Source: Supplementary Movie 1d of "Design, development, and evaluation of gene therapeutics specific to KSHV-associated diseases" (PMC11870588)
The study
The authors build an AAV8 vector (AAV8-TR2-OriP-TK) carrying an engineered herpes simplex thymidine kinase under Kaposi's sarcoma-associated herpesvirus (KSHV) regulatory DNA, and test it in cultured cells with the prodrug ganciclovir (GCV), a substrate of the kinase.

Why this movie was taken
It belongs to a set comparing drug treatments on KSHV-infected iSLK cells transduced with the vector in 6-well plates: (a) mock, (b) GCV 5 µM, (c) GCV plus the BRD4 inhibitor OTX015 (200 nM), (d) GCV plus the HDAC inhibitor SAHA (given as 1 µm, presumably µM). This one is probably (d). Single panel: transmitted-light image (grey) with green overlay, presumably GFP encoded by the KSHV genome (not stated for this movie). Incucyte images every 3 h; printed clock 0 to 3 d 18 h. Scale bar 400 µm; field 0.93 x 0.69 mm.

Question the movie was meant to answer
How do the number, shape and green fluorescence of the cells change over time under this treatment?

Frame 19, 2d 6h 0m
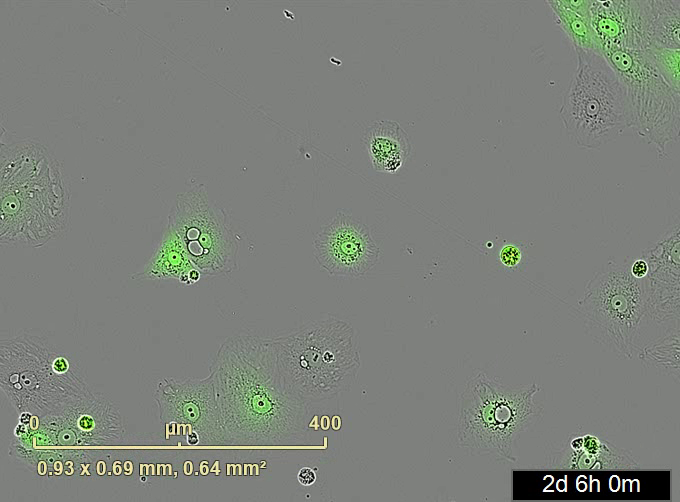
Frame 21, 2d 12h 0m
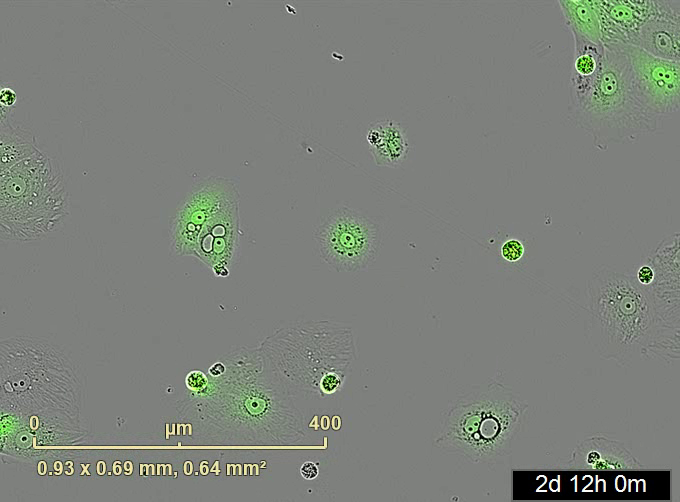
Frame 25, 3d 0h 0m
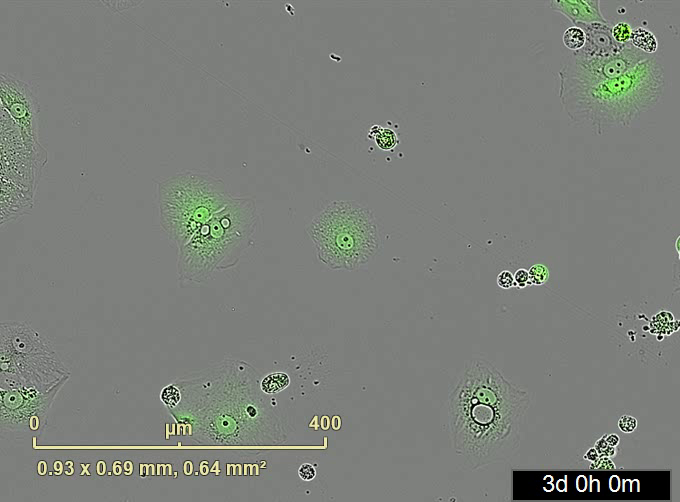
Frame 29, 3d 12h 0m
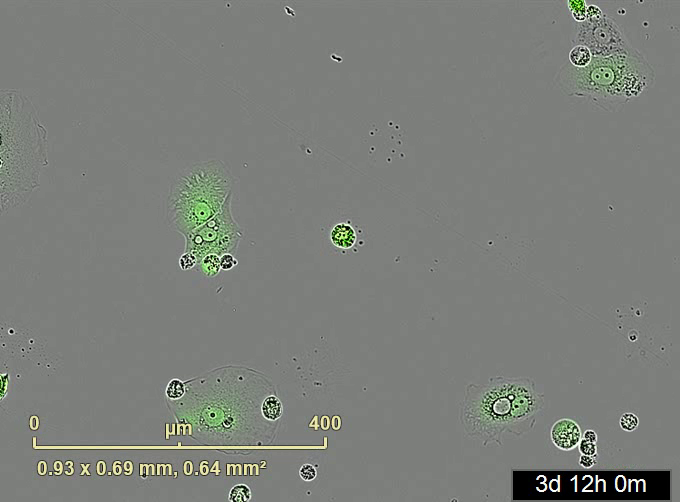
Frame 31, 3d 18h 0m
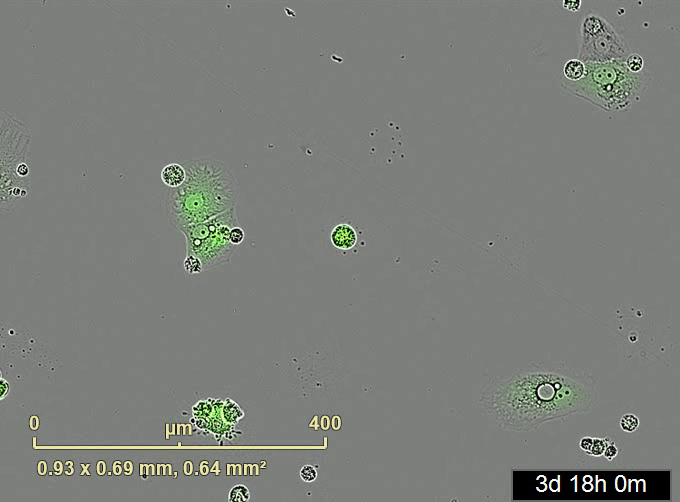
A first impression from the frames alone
A non-professional phagocyte appears to take up a dying-cell fragment, carry it to the nucleus, and later die. Seen: a small dense, initially GFP-bearing body lies at the edge of this spread cell at 2 d 15 h, moves inward over the next frames, and stays beside the nucleus from about 3 d 0 h to 3 d 15 h while host and nucleus shift. By 3 d 18 h the host has collapsed into a blebbed cluster. Inference: inward movement followed by a stable perinuclear position fits uptake and dynein-driven phagosome transport better than debris lying on top. The earlier notes did not describe this path. Engulfed material could also deliver ganciclovir nucleotides or damaged DNA, a contact-limited bystander route, but the host's death about a day later may be coincidence.

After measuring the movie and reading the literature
Dying-cell debris taken up by neighbouring cells
In drug-treated cultures, pieces of dead cells appear to be swallowed by flat living neighbours and come to rest beside the nucleus in four followed cases; two of those four eaters then died, no more than expected when about half of the other cells died too.

What cannot be tested here comes first: the movie has no depth, membrane or acidification signal, so "inside the cell" is an inference, and no experiment blocks uptake.

What is seen is clear. As this treated culture dies, a small dense body at the edge of a large flat green cell moves inward, from 70 to 25 µm from the nucleolus between 2 d 15 h and 3 d 9 h, and then stays at 23-25 µm. Drift is far too small to explain it. From 2 d 18 h the body is ringed by green brighter than any of 89 overlapping comparison sites at the same distance from the nucleolus, while its core stays darker. That fits host cytoplasm around non-green cargo. At 2 d 15 h the ring does not stand out, so the moment of wrapping is not resolved, and phase halo alone overlaps that of a corpse at the margin. One corpse and small specks stay peripheral; another corpse came closer, 79 to 58 µm, but stayed at the margin.

The behaviour is not unique. I followed four events by eye in three treated movies, including this one. A second cell in this field takes in a granular mass. A media-3 cell does so within a few frames, and a granular mass ends beside a nucleus in media-4, with entry less clear. The mock well shows no clear case, but its debris is sparse and short-lived, so it is not a clean negative.

Uptake by non-professional phagocytes is therefore the best reading, at about 85%. Dynein transport is untested; the average speed is about fifty times below that of macrophage phagosomes, although pauses could hide between 3 h frames.

Uptake as the cause of death is not supported. Two of the four eaters were dead or rounded by the end (this host, and the media-4 cell) and two were alive. Among interior cells of this field without followed uptake, about four of eight were also lost (by eye). Direct killing by vector and drug suffices.

The source paper mentions no uptake in the passages searched or the figures viewed, and credits bystander killing to released drug nucleotide and gap junctions. The nearest paper opened already discusses phagocytosis of apoptotic vesicles for this gene-drug pair, and engulfment by such cells is long known. What remains new is a live example in KSHV-infected iSLK cells. A decisive test would mix vector-negative red eaters with vector-positive green cells, block engulfment, and compare survival.

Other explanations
1. Debris on the upper surface carried inward by cortical flow, about 10%. FOR: no z-data; slow path; a left corpse approached from 79 to 58 µm. AGAINST: right corpse and specks stay peripheral; ring above null.
2. Cell spreading over debris, about 4%. FOR: would also weaken the halo. AGAINST: the body moved about 81 µm while a stationary corpse barely moved.
3. Endogenous vacuole or inclusion, about 1%. Other cells carry large bright vacuoles; this body is dark and first seen at or outside the margin.
4. Drift or splicing: excluded for the path.
5. For the death: direct vector plus ganciclovir killing, about 85%. All wells were transduced and this one probably had GCV plus SAHA (treatment inferred from file order); about 4 of 8 other interior cells were also lost.

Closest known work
Nearest opened: PMC6986055 (one passage) names phagocytosis of apoptotic vesicles as a considered HSV-TK/GCV bystander route and cites work favouring gap junctions, with no phagocytosis seen before 10 h. Same gene-drug pair and idea; what remains new is only live examples in KSHV-infected iSLK cells.
PMC3485219 (passages): smooth muscle cells, non-professional phagocytes, engulf aged red cells used as apoptotic models. Same process, other cells, no suicide gene.
PMC3344932 (passages): fibroblasts engulf apoptotic HeLa and Ca Ski bodies and viral DNA reaches recipient nuclei. Same uptake; outcome is transformation.
PMC5719076 (passages): large phagosomes go persistently to the nucleus in macrophages; much faster, dynein tested.
PMC5712531 (abstract opening only): engulfment by fibroblasts, endothelium and epithelium known for half a century.
PMC1080125 (opened, keyword search without match).
One search for KSHV and efferocytosis gave no direct match.

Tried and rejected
Drift and duplicate frames: too small for the path; only frame 32 duplicates. GFP-bearing cargo: ring, not core. Green ring as proof of wrapping at frame 22: rejected, null sites as high. Halo loss alone: rejected, overlaps a corpse. Automatic scan: finds this body in frames 25-28 but misses the clear granular uptake in media-3, so it gives neither rates nor proof of absence. Mock as negative control: inconclusive. Pale vacuoles in a nearby pair: not counted as uptake. Eater versus non-eater death: 2 of 4 against about 4 of 8, by eye, too few to test.

